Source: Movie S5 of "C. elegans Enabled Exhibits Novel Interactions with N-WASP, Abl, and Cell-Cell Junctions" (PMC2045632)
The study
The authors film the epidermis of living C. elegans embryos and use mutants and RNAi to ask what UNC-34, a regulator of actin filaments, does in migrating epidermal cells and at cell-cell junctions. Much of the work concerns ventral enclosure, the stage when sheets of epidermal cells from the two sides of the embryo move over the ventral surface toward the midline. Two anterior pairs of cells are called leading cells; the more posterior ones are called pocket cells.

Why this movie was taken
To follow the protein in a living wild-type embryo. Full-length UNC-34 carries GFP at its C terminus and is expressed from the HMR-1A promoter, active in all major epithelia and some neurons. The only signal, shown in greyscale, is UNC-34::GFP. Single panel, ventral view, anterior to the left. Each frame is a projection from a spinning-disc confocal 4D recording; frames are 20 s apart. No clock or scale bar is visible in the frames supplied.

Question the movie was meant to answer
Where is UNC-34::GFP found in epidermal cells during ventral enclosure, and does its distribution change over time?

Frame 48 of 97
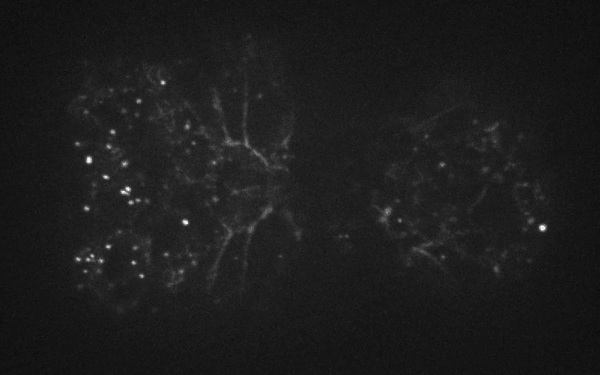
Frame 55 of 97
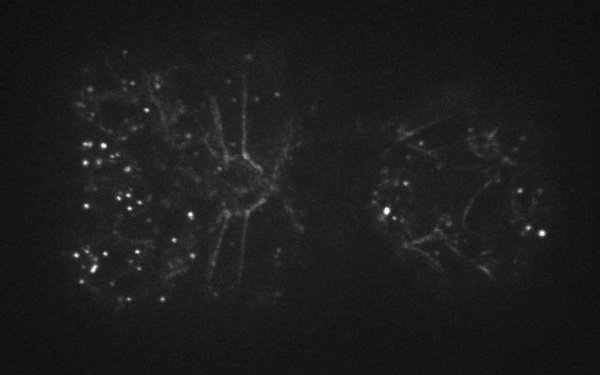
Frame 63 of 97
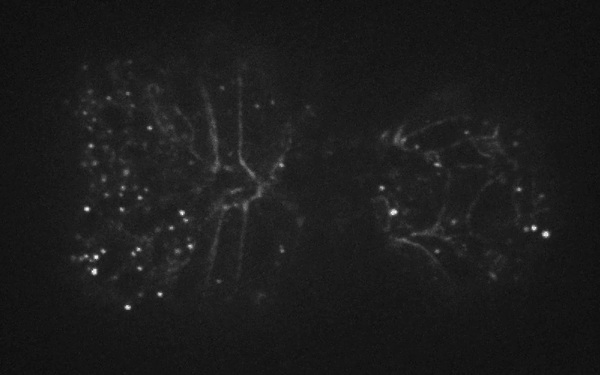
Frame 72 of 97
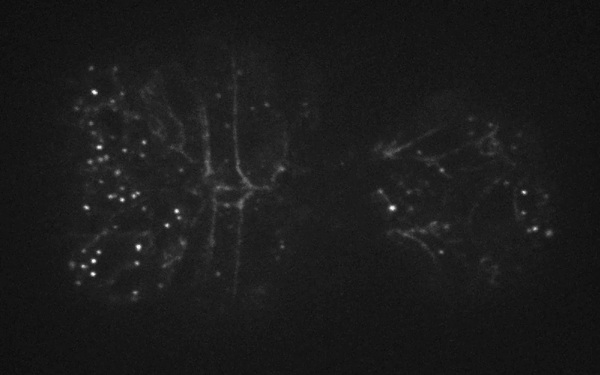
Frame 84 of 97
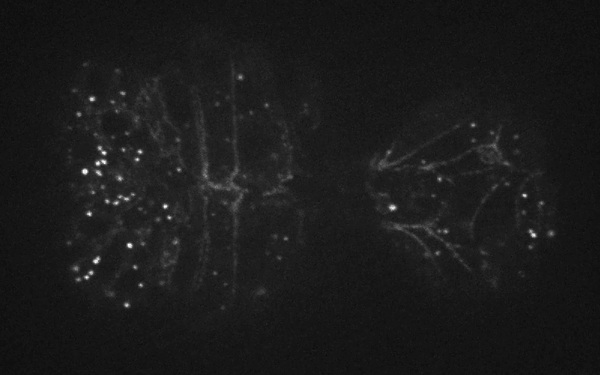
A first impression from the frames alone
The closing cells change from medially tapered to nearly rectangular. Seen: until about frame 55 the two lateral borders on each side lie close together at their medial ends and farther apart laterally. By frame 97 they run nearly parallel, and the medial spacing has roughly doubled by eye on both sides. Both borders shift anteriorly, the anterior one farther, while the front of the embryo barely moves. The notes describe mediolateral convergence but not this change along the body axis. Inference: after contact the medial edge may spread along the new junction. Alternatives are relaxation of a narrow migrating front, pushing by posterior neighbours, or the curved sheet flattening in projection.

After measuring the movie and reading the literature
Skin cells square off around midline sealing
In one worm embryo, the visible outline of a pair of skin cells is narrow at the end facing the belly midline, and that end widens over about 13 minutes as the two sides seal, leaving the outline nearly rectangular; whether sealing causes this was not tested.

What could not be tested comes first. No available movie shows junction outlines of cells that fail to meet, and all are projections, so whether contact causes the change is open.

The shape change itself is there, in 2 of 2 cells measured, in one embryo. The medial gap between the two borders goes from 17.6 px (top) and 20.5 px (bottom) at frames 44-48 to 31.6 and 31.2 px at frames 93-97. The medial-to-lateral ratio rises from about 0.6 to 0.95. That is a factor of 1.5 to 1.8; measured from frames 30-33 it is only 1.3 and 1.5, because the top cell first narrows. The front drifts little while the anterior border moves about 33 px forward and the posterior about 21.

The main rise starts near frames 57 and 60, close to the joining of the neighbours' pointed ends and the first bright seam at about 55-60. The measured cells are therefore not the first to close. The onset is not clean: the top cell widens slowly before it, and both widen at fixed rows between frames 46 and 54.

The first reader's idea that the medial edge spreads along the new junction is not supported as written. Leading-edge arcs are already broad ahead of the neck. At frames 60-80 the old narrow edges are still visible on both sides of the seam, and the seam, measured by eye, goes from about 37 to 30 px. I infer that a longer junction replaces a narrow older edge while slanting borders straighten as the seam zips forward. Release of compression along the body axis is a serious rival, because the lateral gap also partly recovers.

In wild-type S1, one more posterior cell, traced on one side, widens medially from 10-13 to 20 px (8 px from its tip). At 14 px from the tip its rise begins at frame 42, slightly before it reaches the midline at 43-44, its lateral width grows too, and it remains tapered at about 0.74. This is a partial repeat only.

The source paper prints both shapes in Fig 2C-E; the passages I read do not remark on them. The nearest result I opened is wedge-shaped cells at the mouse neural tube closure point. What remains new is a measured widening in two worm cells and the two-edge stage: a modest case of a known kind.

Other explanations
Release of a narrow migrating front or of body-axis compression (0.3). FOR: lateral gap also falls until ~60 and recovers 3-6 px; early widening before contact; S1's lateral width rises 20 to 27 px with the medial width. AGAINST: in S5 the medial gap rises 10-12 px, more than the lateral.
Pushing by posterior neighbours (0.1). FOR: both borders move anteriorly. AGAINST: a push alone should narrow the cell unless the anterior side yields more. Untested.
Projection of a curved sheet (0.1). FOR: no z; the corner moves about 40 px inward (a check corner rows). AGAINST: medial and lateral gaps at similar body-axis positions change differently in the same frames. Local slope near the cleft not excluded.
Drift, bleaching, focus as cause: unlikely; intensity steps lie before frame 25, drift is small along the body axis and both sides agree.

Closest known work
Nearest opened: PMC7008250, mouse neural tube zippering. Same: cells at the closing point have short medial junctions and a wedge shape (length ratio ~0 against ~1 away from it), then leave as it advances. Different: integrin-anchored, cells start rectangular; passages read do not measure re-widening. Left as new: medial widening measured in 2 C. elegans ventral cells of one embryo, and the coexistence of old edges with the new seam.
PMC2045632 (source, opened): same images, shape not discussed in passages read.
PMC7151205 (opened): ventral cells stop and make new junctions after contact; no medial width in passages read.
PMC13072950 (opened): review, filopodial priming with preloaded junction components at the midline; a possible basis for the seam, no shape change in passages read.
PMC7710025, PMC2274882, PMC2744924, all opened: enclosure defects and outlines, no such measurement in passages read.
PMC9148979 (search result only): fly first-row cells elongate during dorsal closure.
Classic 1990s enclosure papers did not come up and were not read; an earlier description is possible.

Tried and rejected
Reversed orientation: rejected, since tail fan and doubled posterior border match anterior-left. Automatic seam length: rejected because lines merged. S4 as no-contact control: rejected; a more posterior cell stays pointed there, but the wild-type S3 counterpart is still pointed at the end too. S1: peaks were chosen by hand among several, only the top cell was traced; the bottom partner and other pocket cells were seen but not measured. S2: too faint.

